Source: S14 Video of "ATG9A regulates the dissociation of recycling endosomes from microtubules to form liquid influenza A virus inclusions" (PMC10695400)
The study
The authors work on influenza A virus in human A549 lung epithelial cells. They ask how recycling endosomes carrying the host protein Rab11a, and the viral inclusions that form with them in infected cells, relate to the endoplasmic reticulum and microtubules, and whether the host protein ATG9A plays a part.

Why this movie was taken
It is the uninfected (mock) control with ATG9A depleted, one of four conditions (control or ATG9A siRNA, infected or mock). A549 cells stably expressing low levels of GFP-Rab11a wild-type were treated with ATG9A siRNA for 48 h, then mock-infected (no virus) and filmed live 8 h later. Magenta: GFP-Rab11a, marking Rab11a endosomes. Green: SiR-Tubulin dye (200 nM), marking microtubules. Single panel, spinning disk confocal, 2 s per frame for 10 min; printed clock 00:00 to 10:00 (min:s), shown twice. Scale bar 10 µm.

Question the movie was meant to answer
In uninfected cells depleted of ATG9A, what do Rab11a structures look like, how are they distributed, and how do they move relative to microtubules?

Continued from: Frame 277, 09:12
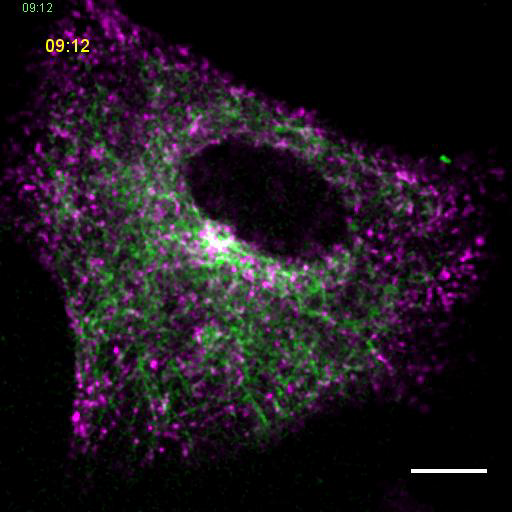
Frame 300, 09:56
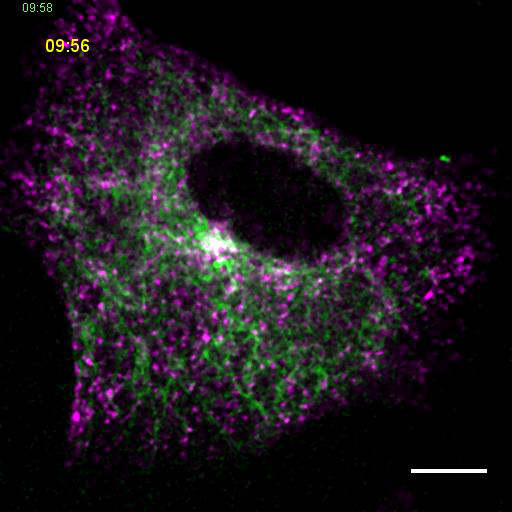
The recycling system ends the movie much as it began: Rab11a endosomes remain small, dispersed and constantly rearranged in this uninfected, ATG9A-depleted cell. The rod aligned with a slanting filament at 09:12 is lost by 09:20, and a branched Rab11a group about 2 µm across near the concave flank is distinct only at 09:48. About 13 µm below the recycling compartment, Rab11a spots of changing shape recur from 09:12 to 09:56, perhaps vesicles pausing where tracks meet, or simply crowding. The small ring-like body holds its place to about 09:25 and then no longer stands out, so after some 50 s it too did not become an inclusion.

The bright Rab11a spot at the lower corner stays fixed throughout, consistent with local tethering, although total Rab11a there has fallen to little more than half its maximum. The outer end of the right-hand microtubule strand remains but is curved by 09:56, and the recycling compartment keeps its place.

ATG9A depletion thus permits ongoing Rab11a rearrangement without visible collapse or inclusions. Whether it alters endosome speed or microtubule attachment needs faster single-vesicle tracking and a control-siRNA comparison across many cells.

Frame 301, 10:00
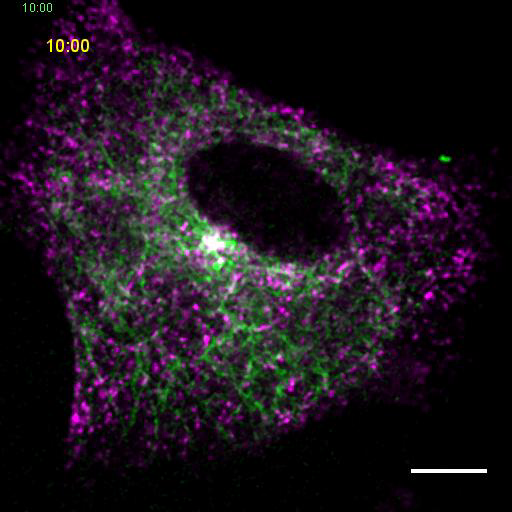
Rab11a endosomes line up with microtubules at several sites in these last seconds, while the layout of the recycling system stays the same. About 13 µm below the recycling compartment, the recurring Rab11a spot keeps its place from 09:56 but is longer by 10:00, and a filament about 6 µm long now slants away beside it. This strengthens the case for vesicles pausing on a track there over simple crowding. A rod about 2 µm long also lies at the other end of this filament, and further rods form a broken line toward the concave flank. These could be tubules or neighbouring vesicles; the filaments' sudden clarity may be focus, and no run is resolved.

The recycling compartment, the outer end of the right-hand microtubule strand and the lower-corner Rab11a spot all hold position. The movie therefore ends with dispersed, mobile endosomes, some apparently held at the cell's corners, and no lasting interior inclusions. ATG9A loss alone does not produce inclusions here, but subtler effects on microtubule attachment need the control-siRNA comparison.

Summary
This uninfected, ATG9A-depleted A549 cell keeps an active recycling system with a stable layout. From 00:00 to 10:00, Rab11a endosomes remain small puncta and short rods dispersed from nucleus to margins, densest around a tubulin-rich focus beside the nucleus, probably the recycling compartment at the centrosome, which holds its place. In the interior, Rab11a groups form and disperse within seconds: a body about 2 µm wide at 08:24 is gone by 08:36, while a small ring-like body lasts from about 08:40 to 09:25. Rab11a lasts longer at the cell edge and builds up there reversibly: at the pointed margin it roughly triples from 00:50 to 05:20 before the body loosens by 06:36, and at the lower corner it triples from 05:30 to about 08:10, then falls by nearly half by 10:00. Some microtubules outlast the Rab11a groups near them: one straight strand to the lower edge is present throughout, while another loses its inner part after about 07:00. A round tubulin-dye body runs about 5 µm along the nucleus (05:12 to 05:20), returns (06:20 to 06:44) and docks beside the recycling compartment, so long-range transport still works.

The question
The movie answers mostly. Rab11a structures are small (median spot about 0.35 µm²), dispersed and without lasting interior inclusions. The mock cell with control siRNA (S13 Video) gives the same spot size, while the infected control-siRNA cell (S11 Video) gives about 0.58 µm². Rearrangement is fast: image detail around comparably bright spots has a correlation of about 0.07 after 10 s in the lower interior, against 0.43 and 0.31 at the two corners. Rab11a is associated with microtubules beyond chance: 53% of bright puncta lie on the brightest quarter of the tubulin signal, against 26% when one image is shifted by 1.6 µm; the control mock cell gives 53% against 28%. The row along a bending filament at 07:16 fits transport on tracks. In other work on A549 cells, long-distance Rab11a movement needed intact microtubules (PMC6946661). Single runs are still unresolved, because bright puncta lie about 1.6 µm apart and frames 2 s apart cannot link them reliably. With one cell per condition, no ATG9A effect on speed can be claimed or excluded.

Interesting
First, Rab11a accumulates at cell corners with little tubulin. The bright lower-corner spot at 10:00 lies about 3.5 µm along the edge from that at 05:56, so the region, rather than one vesicle, probably retains endosomes. The rim of the control mock cell is also more persistent than its interior, but less so than here (correlation after 40 s 0.13 against 0.36), so retention does not require ATG9A loss. Actin and myosin V might hold them, as myosin-Vb does in HeLa cells (PMC2533098); I am fairly sure of retention, unsure of mechanism. Imaging F-actin and inhibiting myosin V would test this.

Second, dye-filled bodies move like motor cargo. One advances about 3 µm inward between 03:30 and 03:44; the later one reverses direction, with runs at about 0.5 to 0.8 µm/s, then remains at the edge of the recycling compartment to the end. I am fairly confident that its return is one body, less so about its identity and about the outward trip, because other dye spots lie nearby; SiR dye may collect in lysosomes. LysoTracker and dynein inhibition would test this.

Third, Rab11a sometimes pauses where it overlaps tubulin, as at a double-positive spot seen around 07:28 and again from about 07:40 to 07:56. Endosomes may pause where microtubules cross, but confidence is low: the interior pattern keeps almost no memory after 40 s, so repeated use of fixed sites is weak, and crowding or focus could explain single cases. Volumetric tracking, compared with randomised positions and nocodazole treatment, would tell.

